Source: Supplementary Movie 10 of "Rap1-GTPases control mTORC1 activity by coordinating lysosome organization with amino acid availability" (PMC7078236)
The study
The authors use cultured human cells to ask how the small GTPase Rap1 affects lysosomes and the nutrient-sensing kinase complex mTORC1. Part of the work examines whether the actin cytoskeleton has a role in lysosome positioning and movement.

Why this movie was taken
It belongs to a pair (Movies 9 and 10) of live U2OS cells, one treated with DMSO (control) and one with 0.1 µM latrunculin A, an inhibitor of actin polymerization, for 30 min. From the file order this one is most likely the latrunculin A cell; the available text does not confirm which is which. Red is LAMP1-mCherry, marking lysosomes; green is LifeAct-EGFP, marking F-actin. It is a single confocal plane in one panel, showing a small part of a cell at high magnification. The printed clock runs from 0 to 30 s over 31 frames, about 1 s apart. Scale bar 1 µm.

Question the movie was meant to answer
How do lysosomes and F-actin behave, and how are they arranged relative to each other, over half a minute under this treatment?

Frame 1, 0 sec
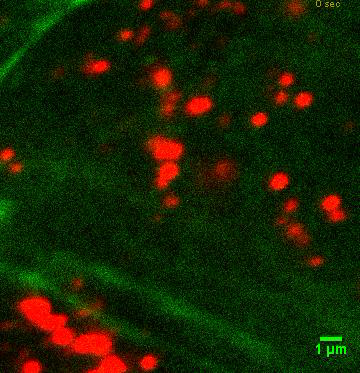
Lysosomes in a U2OS cell are held in place or carried by two filament systems. From other work, kinesins and dynein haul them long distances along microtubules, while actin filaments and myosins can tether them, confine them or move them short distances; in neuronal dendrites, actin patches stall lysosomes and latrunculin A makes them more mobile (PMC6669925). Position matters because mTORC1 is activated on the lysosomal surface, and peripheral and perinuclear lysosomes can differ in signalling. This is very probably the latrunculin A cell, because the companion movie carries the arrowed lysosome-associated actin patches that the authors ascribe to DMSO cells. Latrunculin A sequesters actin monomers, so filaments are lost as they turn over. Microtubules are unlabelled.

At the start, LAMP1-mCherry marks many separate lysosomes (probably some late endosomes too), mostly about 0.5 to 1 µm across, scattered through the cytoplasm singly or in small groups. A denser group packs together beyond a pair of actin bundles; it may be the perinuclear pool, but no nucleus is identifiable. Saturated signal could merge touching neighbours. LifeAct reports a few broad bundles, probably stress fibres or cortical cables, and otherwise a weak haze that may include monomeric actin. Most lysosomes lie away from the bundles, with no visible actin coats and none of the companion cell's bright patches. That fits partial depolymerization, with the bundles as a more resistant pool. Motion cannot yet be judged.

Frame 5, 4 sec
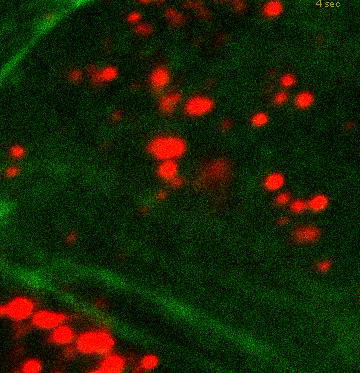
Lysosome motility continues here, but it is uneven: some organelles travel while neighbours barely move. A small LAMP1 vesicle, first seen between the paired actin bundles beside the dense group, covers about 2 µm in 3 s, crossing the tapered end of the outer bundle in uneven steps before it pauses. That directed, stop-and-go run at under 1 µm/s fits microtubule motors, probably kinesin if the vesicle came from the group and the group is perinuclear, neither of which is shown. The outer bundle is evidently not a complete barrier, though the vesicle could have passed above or below it.

Within the dense group, one large lysosome shifts about 0.6 µm in the last second, separating bodies that had looked merged, so they were touching rather than fused. A small lysosome swings round its bright partner within the first second, then the two drift together toward others, lining up as a chain, perhaps on a shared track or through contact. Other lysosomes hold position to within about 0.1 µm, which fits tethering or simply no engaged motor. The paired LifeAct bundles hold their place, the bundle opposite the dense group edges inward by less than 0.1 µm, and no actin signal follows the moving lysosomes.

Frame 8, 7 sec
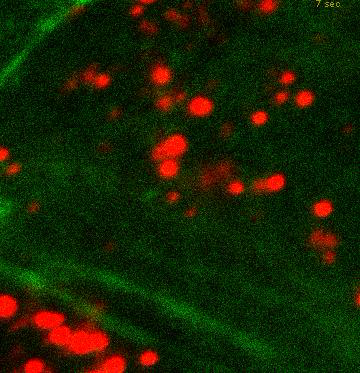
Individual lysosomes switch quickly between pausing and running, and the chain described earlier proves transient. Its smallest member slips under the large, nearly stationary lysosome and emerges on the far side, moving roughly 1.3 µm between 5 and 6 s. A second member follows a second later with a step of similar size and ends touching that same large lysosome, while the bright former partner stays behind and drifts slightly away. Two bodies taking nearly the same path one after the other suggests a shared microtubule, though 1 s sampling leaves their identities slightly uncertain. The contacts evidently did not bind these organelles firmly together.

The vesicle that had crossed the outer bundle, probably the same one, resumes its run away from the dense group, mostly in one fast step. Several other lysosomes only jiggle, so motor engagement still differs between neighbours. A compact LifeAct patch stands out within a micrometre of a small LAMP1 body at the end of the central stack and stays put while that body jiggles, so some actin persists near lysosomes without visibly moving with them. No actin tail accompanies the runs, which argues against actin-comet propulsion but does not exclude fine filaments or myosins. The paired bundles keep their place.

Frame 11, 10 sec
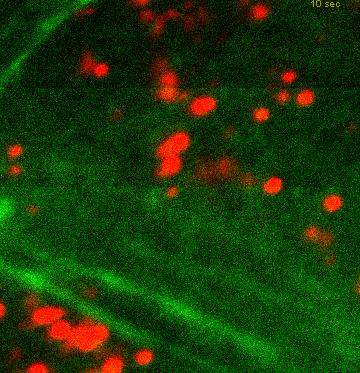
Lysosome transport stays patchy, with bursts in some organelles and near-standstill in others. One lysosome keeps its place until 9 s, then closes on the lysosome beside it within a second, so they now overlap in projection; earlier contacts here did not last, so this need not be fusion. The larger of an isolated pair far from the foursome of lysosomes steps about half a micrometre in the same second while its smaller neighbour barely moves. A faint LAMP1 vesicle between the paired actin bundles, close to the inner one, shifts about half a micrometre further into the gap over 3 s; it is already clear of that bundle's core when the move starts, so no second crossing is shown.

The small chain member that had slipped past the large lysosome moves toward a diffuse LAMP1 patch, dims at 8 s and is gone by 9 s, so it probably moved out of the focal plane. The follower that had touched the large lysosome is also lost by 8 s. LifeAct brightens at 10 s from a sharp scan line downward, an imaging step rather than polymerization. The compact LifeAct patch near the central stack persists, the paired bundles hold, the opposite bundle creeps inward by about 0.1 µm, and no actin tail follows the moving lysosomes.

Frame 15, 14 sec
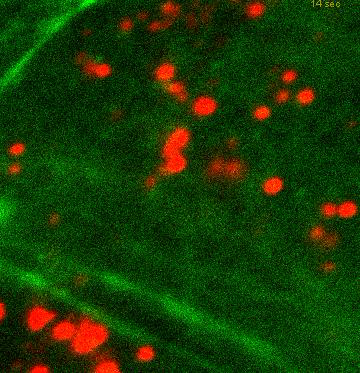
The clearest long run carries a small LAMP1 vesicle about 4 µm, four to five lysosome diameters, in 4 s. It starts faint beside the diffuse LAMP1 patch, reaches a bright lysosome by 11 s, passes along or over it by 12 s, emerges by 13 s and meets the next lysosome at 14 s. This run passes the same large lysosome as the earlier chain members but in the opposite direction, and ends at their bright former partner, which itself moves the same way, mostly in the last 2 s. Steps near 1 µm/s in both directions along nearly one path fit a shared microtubule with opposing motors, kinesin and dynein. The vesicle brightens as it comes into focus, so it may be a former chain member that reversed, but the gap leaves its identity open.

Contacts again prove separable: a cluster overlapping through 13 s splits into a round lysosome and smaller bodies at 14 s, and a large member pulls away within the dense group. Small LAMP1 bodies at the end of the central stack come to lie beside the compact LifeAct patch from 12 s, a possible local actin contact. Elsewhere lysosomes hardly move, as if tethered or without engaged motors. The bundle opposite the dense group creeps inward by under 0.2 µm, the paired bundles hold and no actin tail accompanies the run, so visible actin rearrangement is not driving it.

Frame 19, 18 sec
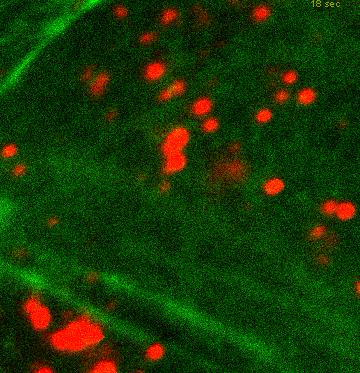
Lysosomes now rearrange mostly by short local moves rather than long runs. One near the centre stretches at 15 s, and by 16 s a smaller LAMP1 body lies beside it, about one lysosome diameter away between centres, where it stays through 18 s. A hidden neighbour probably slid out from under it, as in earlier overlaps, though fission cannot be excluded without a membrane or content marker. In the pair just behind, the smaller member swings to the other side of its partner within about a second, which fits contact or a loose tether with some freedom to pivot. A faint LifeAct signal persists where those two meet; it could be a small actin patch, but it is near background.

In the dense group, two bodies close up until their outlines merge, while a small lysosome at its margin shifts away. The foursome of lysosomes on the opposite side of the central ones barely moves. The paired LifeAct bundles hold and the bundle opposite them creeps inward by only about 0.1 µm, far slower than the lysosomes, so these moves need no visible bundle remodelling.

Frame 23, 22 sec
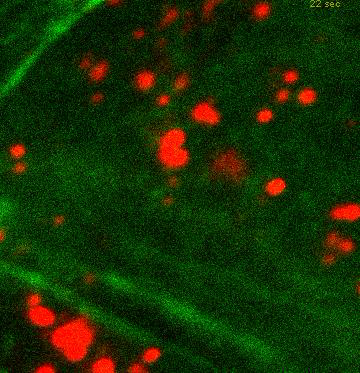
Lysosome contacts keep forming and breaking while the long runs have largely paused. The central lysosome and the smaller body that had appeared beside it close their gap by 20 s and overlap from 21 s. This return makes reversible association more likely than fission at the earlier separation. Their joint outline then tilts rather than rounding up, so fusion is not shown.

The nearby pair does the opposite: its members draw apart steadily, from about 0.5 to 1.1 µm between centres, with a clear gap by 22 s. Any link or contact there was temporary. The faint LifeAct signal that lay between them stays beside the larger member after they part; it looks weaker mainly because the whole LifeAct image is dimmed in a step at 20 s. A small actin patch next to that lysosome is therefore plausible, but it did not keep the pair together.

A faint vesicle hardly moves through 21 s, then jumps over one vesicle diameter in a second and brightens as it enters focus, which fits abrupt motor engagement. Meanwhile a foursome of lysosomes on the far side stays nearly fixed, so this is not bulk cytoplasmic flow. The dense group reshuffles, the paired bundles hold their place and the opposite bundle creeps slightly inward.

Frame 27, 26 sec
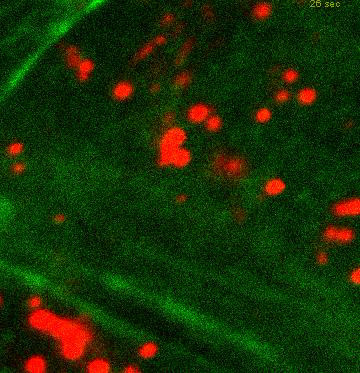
Transport picks up again near the centre, while the foursome on the far side still barely moves. One large round lysosome, neighbour to the pair that drew apart by 22 s, jumps about 1 µm, one diameter, between 22 and 23 s, dims as it probably leaves the focal plane, then brightens and stops by 25 s. The pair's own members make no such jump: the larger stays beside its faint LifeAct patch, while the smaller drifts off and fades. Three lysosomes beyond the jumping one gather into a touching cluster nearer the closest actin bundle.

The central lysosome and the companion it overlapped at 21 s part again by 26 s, supporting reversible contact over fusion. A notched cluster beside them now shows a third lobe, so it is several pressed-together bodies, whereas in the dense group two large members merge in outline from 23 s.

A LAMP1 body stretches into a streak by 25 s, and another lies nearly parallel at 26 s. They may be tubules drawn along microtubules, though motion blur could contribute; no LifeAct strand runs along either. The paired bundles hold, and the bundle nearest the cluster creeps slightly further inward.

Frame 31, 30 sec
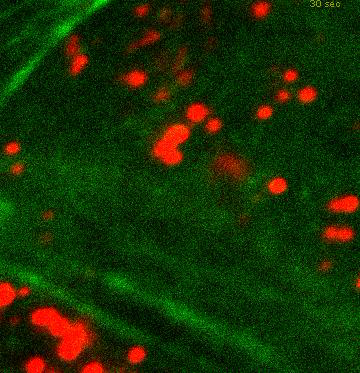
Lysosomes keep meeting, sliding past and pulling away from one another through the end of the recording. A faint LAMP1 vesicle approaches a large lysosome by 28 s; at 29 s a similar body sits on its other side, probably the same vesicle having passed around it. The large lysosome meanwhile moves nearly one diameter the opposite way, mostly after 28 s, which would fit opposing motors or a shared track. The notched cluster changes shape as its members pivot, yet they stay together. In the dense group, lobes reappear between the large members, favouring contact over fusion.

The two streaked LAMP1 bodies stay elongated across successive frames, making motion blur an unlikely sole explanation; tubules are more plausible, though aligned vesicles remain possible. The foursome stays nearly fixed. The bundle opposite the dense group edges inward by about 0.1 µm more, ending roughly 0.8 µm from where it began, while the paired bundles shift by little more than 0.1 µm in all. Lysosome motility thus persists, at steps far faster than that slow bundle movement, but one treated cell cannot show how much latrunculin altered it.

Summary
Lysosomes probably combine motor-driven travel along microtubules (unlabelled here) with tethering or confinement, in which actin can take part. LAMP1-marked lysosomes stayed motile throughout, but neighbours behaved differently. One vesicle crossed the outer of the paired actin bundles by 4 s; others ran and paused at 5–7 s, with steps up to 1.3 µm in a second. One then travelled four to five lysosome diameters by 14 s, back past the same large lysosome in the opposite direction. From 15 to 22 s movement was mostly local, with larger jumps again from 22 s. Contacts repeatedly formed and broke: the central lysosome and its companion overlapped at 21–22 s and were separate at 30 s. Four lysosomes on the far side kept almost the same arrangement. Elongated LAMP1 bodies, possibly tubules, appeared late.

The paired LifeAct bundles beside the dense group held their place, while the bundle at the opposite side crept steadily toward the lysosomes by about 0.8 µm. LifeAct brightness steps at 10, 13, 17 and 20 s are imaging changes.

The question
Lysosomes move in stop-and-go fashion while others stay nearly fixed (compare 0, 7, 14, 22 and 30 s). Most lie away from the visible F-actin bundles; the dense group is beside a pair of them, and one vesicle crosses the outer one. No clear actin coats or tails accompany the moving lysosomes; only a few faint LifeAct patches lie near small LAMP1 bodies. Fine filaments below detection remain possible, and a single plane cannot show whether a vesicle crosses through, above or below a bundle.

The companion movie, whose arrowheads match the authors' description of DMSO cells, makes this almost certainly the latrunculin A cell. There, bright compact LifeAct patches sit beside several lysosomes throughout; here such strong patches are rarer, about one per frame against four. One-second lysosome steps are typically somewhat larger here (median about 0.1 against 0.06 µm), though the difference shrinks for the brightest organelles. This agrees with neurons, where a higher dose of latrunculin A reduces lysosome pausing (PMC6669925). With one cell per condition and different cell regions, it suggests but does not establish that losing actin patches frees lysosomes.

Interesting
First, the far-side foursome shifts only about 0.1–0.4 µm in 30 s, largely together, while nearby lysosomes travel. They may share a local matrix or ER contacts, or simply lack engaged motors. The immobility is clear and the cause is a guess; it persists although actin patches are scarce. Imaging ER and microtubules, then depolymerizing microtubules, would help.

Second, the actin bundle opposite the dense group moves sideways at about 1.6 µm per minute while the paired bundles stay put, so whole-field drift is unlikely. It could be a retracting or contracting cortical cable. I am fairly sure of the shift but not of its cause, since focus drift on a sloped bundle could mimic it. Z-stacks and myosin II inhibition would test this.

Third, vesicles pass the same large lysosome in both directions within 10 s, and lysosomes repeatedly touch and separate. Opposing motors on a shared microtubule would explain the traffic; the contacts could be crowding there or brief meetings that exchange contents. Reversibility is well supported, exchange is not shown. Differently loaded dextrans, imaged faster with microtubules labelled, would distinguish these.

